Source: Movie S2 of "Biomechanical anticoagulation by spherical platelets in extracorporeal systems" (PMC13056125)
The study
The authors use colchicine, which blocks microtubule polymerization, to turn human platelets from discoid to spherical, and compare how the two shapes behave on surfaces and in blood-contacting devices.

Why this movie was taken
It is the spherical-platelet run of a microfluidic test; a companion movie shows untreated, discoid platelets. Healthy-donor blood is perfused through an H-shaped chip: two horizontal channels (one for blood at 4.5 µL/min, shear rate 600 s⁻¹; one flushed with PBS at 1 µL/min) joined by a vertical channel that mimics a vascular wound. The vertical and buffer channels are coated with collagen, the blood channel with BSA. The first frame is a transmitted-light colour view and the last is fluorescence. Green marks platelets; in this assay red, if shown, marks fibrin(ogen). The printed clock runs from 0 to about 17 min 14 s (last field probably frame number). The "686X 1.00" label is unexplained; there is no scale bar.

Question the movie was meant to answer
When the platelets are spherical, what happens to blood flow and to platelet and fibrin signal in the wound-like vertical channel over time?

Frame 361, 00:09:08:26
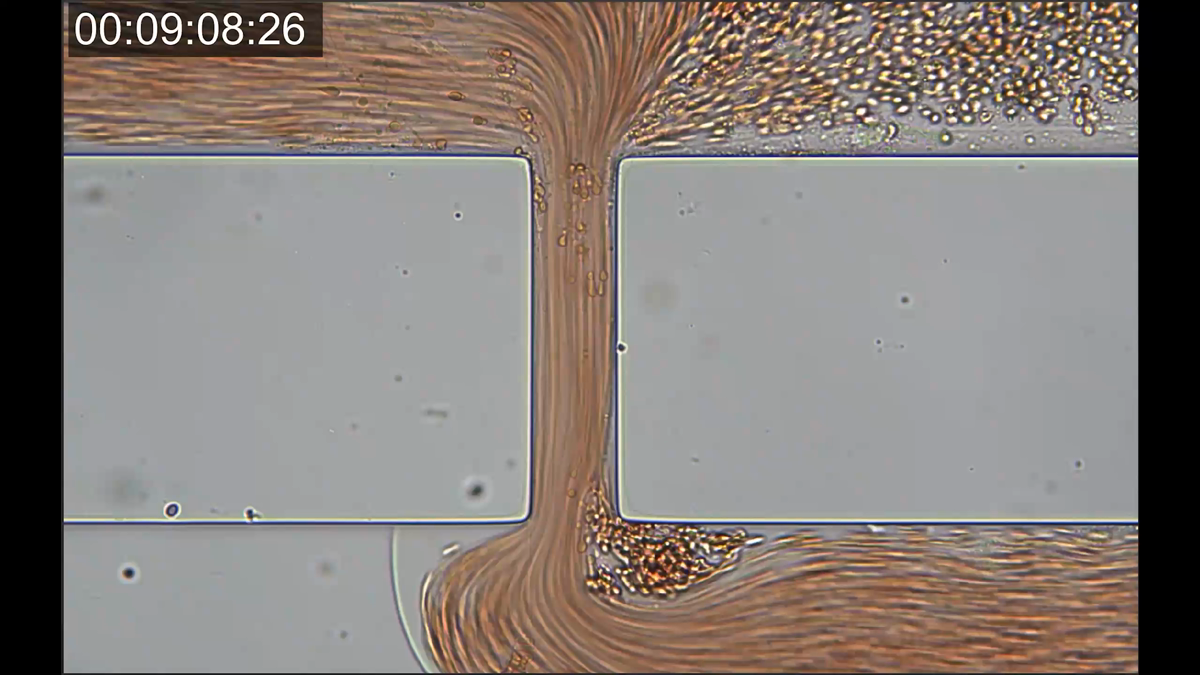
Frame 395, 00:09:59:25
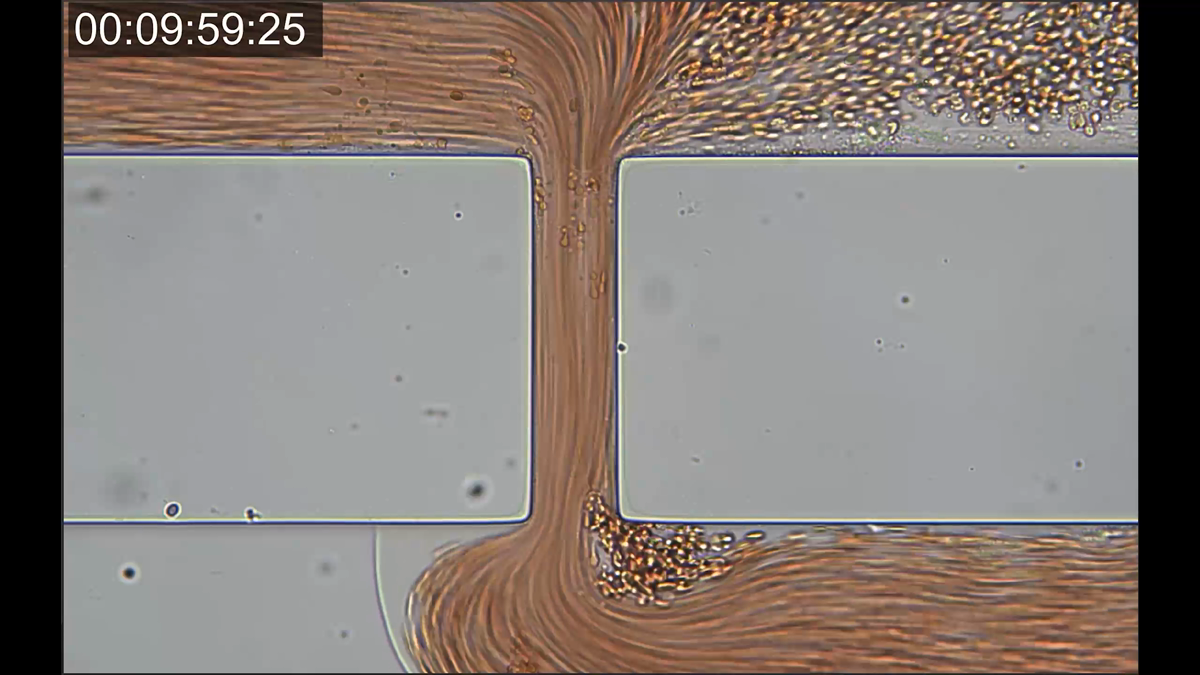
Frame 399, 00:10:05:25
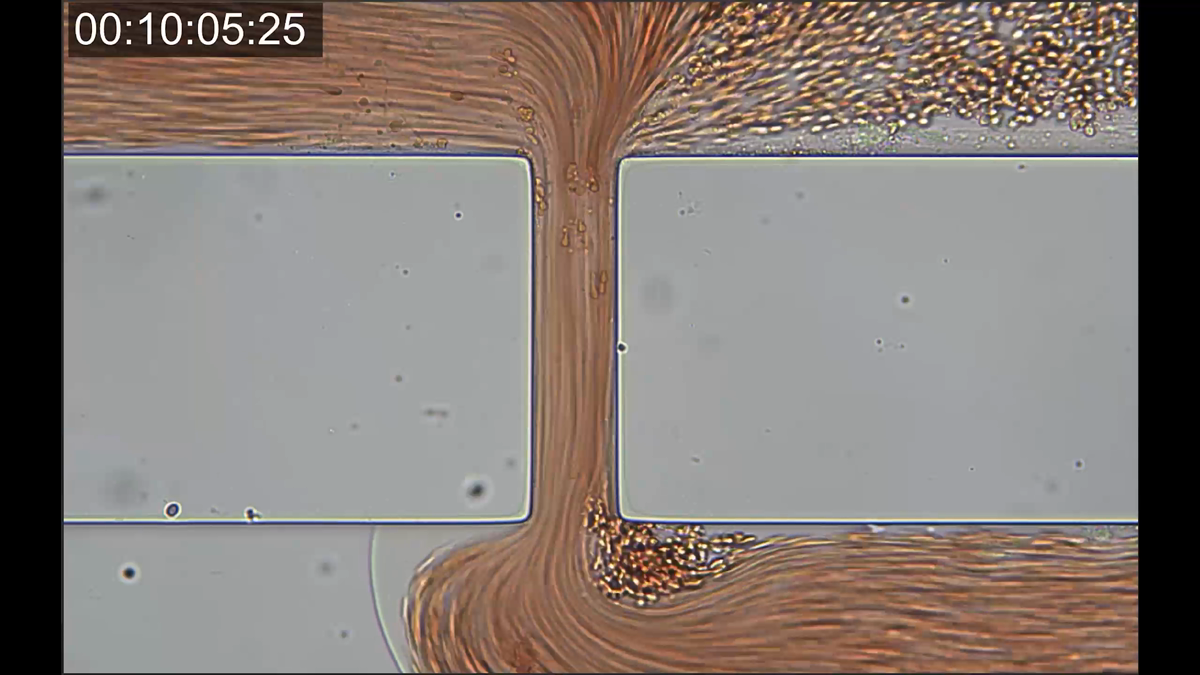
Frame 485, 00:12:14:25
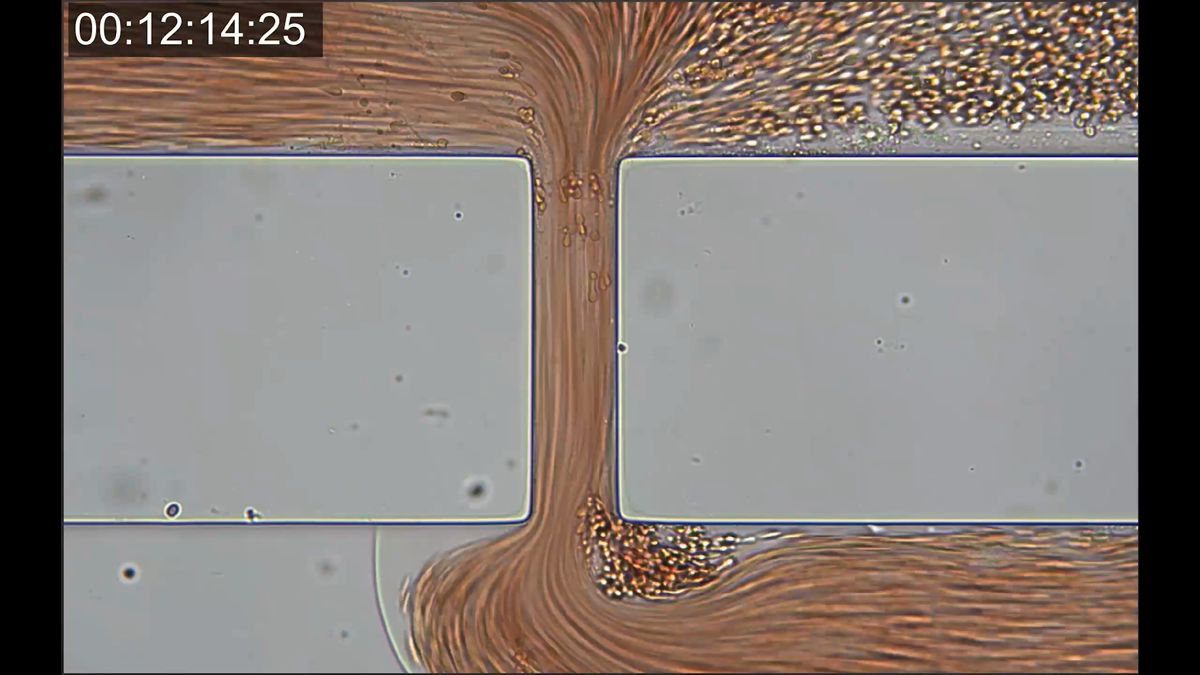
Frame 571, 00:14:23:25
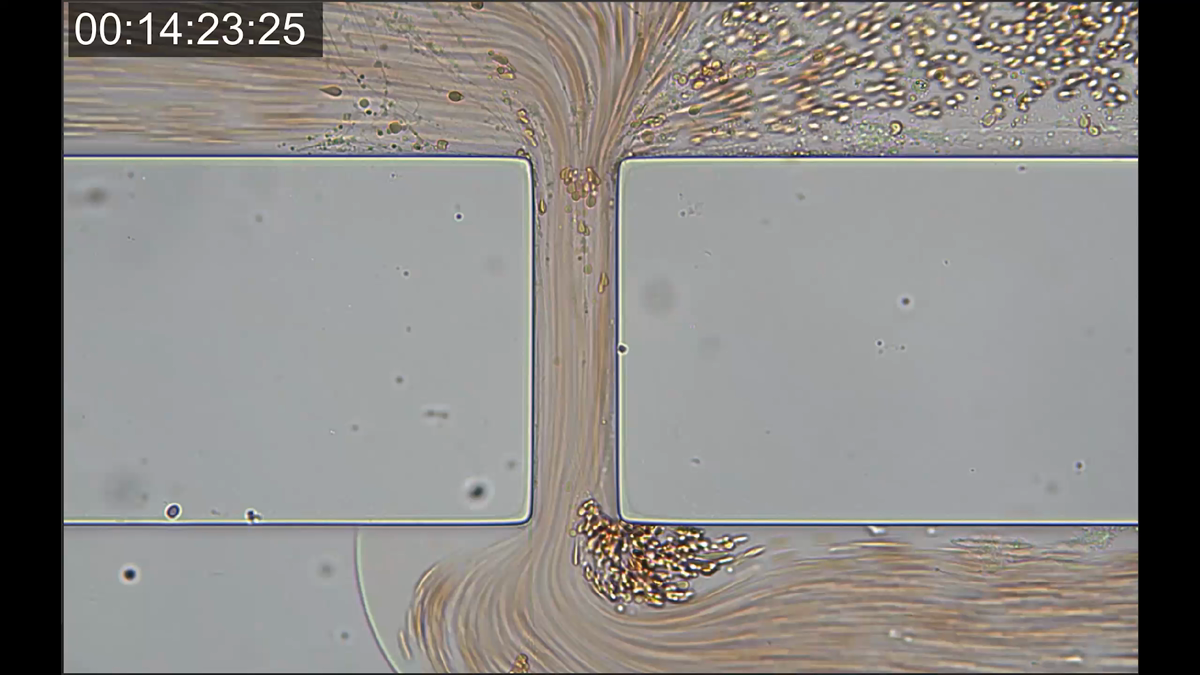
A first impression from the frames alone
A branched, beaded strand network with tethered bodies persists on the passivated side, with only faint platelet label. Seen: small bodies and fine strands hold their places in fast flow from about 7:23. They look more branched and beaded in later frames, especially after red cells thin at 13:32, but much of that gain may be visibility. At 16:56 this site has far less platelet label than the slow-arm aggregates. Established: adherent platelets under flow can be drawn into long membrane tethers, and von Willebrand factor, fibrin and DNA can also form strands. Inference: the beads could be pearled membrane tethers from platelets lacking microtubule support, or small bodies strung on a protein or DNA fibre. The background predicts neither.

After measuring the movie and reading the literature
Sticky blood strands formed beside a trapped bubble
In one run, fine beaded strands with platelet clumps and red cells hold fast on the supposedly non-stick side of the blood channel; the clumps and a patch on the wall were already there while a trapped air bubble bent the flow, but when the long strands formed and what they are made of cannot be told.

What these strands are, and what made them, is untested: nothing here stains VWF, DNA, membrane, or fibrin at strand resolution, and there is one run.

The structure itself is real. Once the red-cell veil thins at about 13:32, time-medians show thin lines, beads, anchored teardrop red cells and a wall fan on the BSA-coated side. Maps from then to the end agree at r=0.90, and 3 of 4 traced strands stand 2 SD or more above random paths in the last window. Earlier, evidence is mixed. Fixed bodies and the pooled ridge set are detectable from 7:26, but 0 of 4 individually traced strands pass 2 SD under the veil. The apparent increase in branching coincides with the veil thinning; I find no secure growth, though a small addition is possible.

The setting matters more than the first reader saw. Until 7:20 an air bubble filled the upstream channel and blood curled down beside it. The clear gap at the wall has no fan in frames 1-237 and the start of one by 7:17. Fig. 2B4 still contains the bubble edge, and 4 of 4 labelled clumps in this area map by eye to its green spots. So clumps and part of the fan predate the bubble's exit. For the long strands this is only suggested: 9 of 11 hand-traced strands lie nearer the old flow than the later one, but tracing is biased, and automatic segments (31 of 50 late, 30 of 59 early) do no better than shuffled positions.

The label claim needs splitting. Wall fan and lower beads are at background, but four clumps reach 40-62 against 21-22, with a slow-arm maximum of 193.

Long crossing lines that hold platelets and red cells fit a protein fibre somewhat better than platelet tethers; red cells are known to bind VWF strings, and fibrin forms films and tethering fibres at air interfaces. That is inference. Spilled collagen is a fair rival, especially for the floor strands, and pearled membrane is not excluded. The discoid and mixed runs show no such net (0 of 2), but have neither bubble corner nor clearing there, so they cannot say whether platelet shape matters.

The passages and figures examined describe neither strands nor bubble. The use of the finding is a caution: this one spherical-platelet run has a local deposit and a bubble-disturbed inlet outside the measured channel. A bubble-free repeat with VWF, fibrin and membrane stains would settle it.

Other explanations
1. Pearled platelet membrane tethers after microtubule loss (0.12). For: beads on thin lines, platelet clumps on the main strand. Against: 70-80 um length, crossings, attached red cells, lower beads at background label. Membrane was not stained at strand resolution; no matched discoid view.
2. Collagen fibrils spilled from the passage mouth during coating (0.18). For: strands converge on the mouth; Fig. S1C shows the collagen meniscus there. Against: the one wall fan is absent in the clear gap before 6:05. Floor strands cannot be checked, so this stays open for them.
3. DNA threads from white cells (0.05). Untested; minutes are short for it (general knowledge).
4. Several of these together, or another residue (0.13).
5. Imaging artefact or streak residue (0.02). Against: bodies stay fixed over minutes and lines cross the streaks.
Separate question: true growth after 13:32 as the main cause of the increased branching, 0.1.

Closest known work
Nearest opened: PMC6053440 (passages read): stressed red cells bind VWF surfaces and endothelial VWF strings under flow. Same: red cells held on strings. Differs: VWF stained, endothelium, no binding to BSA. Left as new here: only the setting, one deposit beside a bubble on a BSA-coated channel with colchicine-treated platelets.
Also opened: PMC6063501 (passages read): fibrin(ogen) film at a blood-air interface joined to the clot by tethering fibres; static clots, fibrin labelled.
Not opened, abstracts only: PMC4928115, neutrophil tethers 2-30 um; PMC5567343, flow stretches VWF.
Flow-drawn platelet tethers are established knowledge, but my searches returned no paper on them to open.

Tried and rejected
Automatic strand orientation: did not support the flow-memory idea. Path contrast under the veil: 0 of 4 strands above 2 SD from 7:26 to 13:15, so single-strand persistence is unproved there. Fluorescence on dark pixels: inside shifted-mask range for the wall fan, just above in the mid region (22.02 vs 21.25-21.88), above in the top region. Dark-area growth: confounded with the clearing veil. Frame jumps, notably 187, 241 and 537, suggest that the clock hides pauses, refocus or perfusion changes.

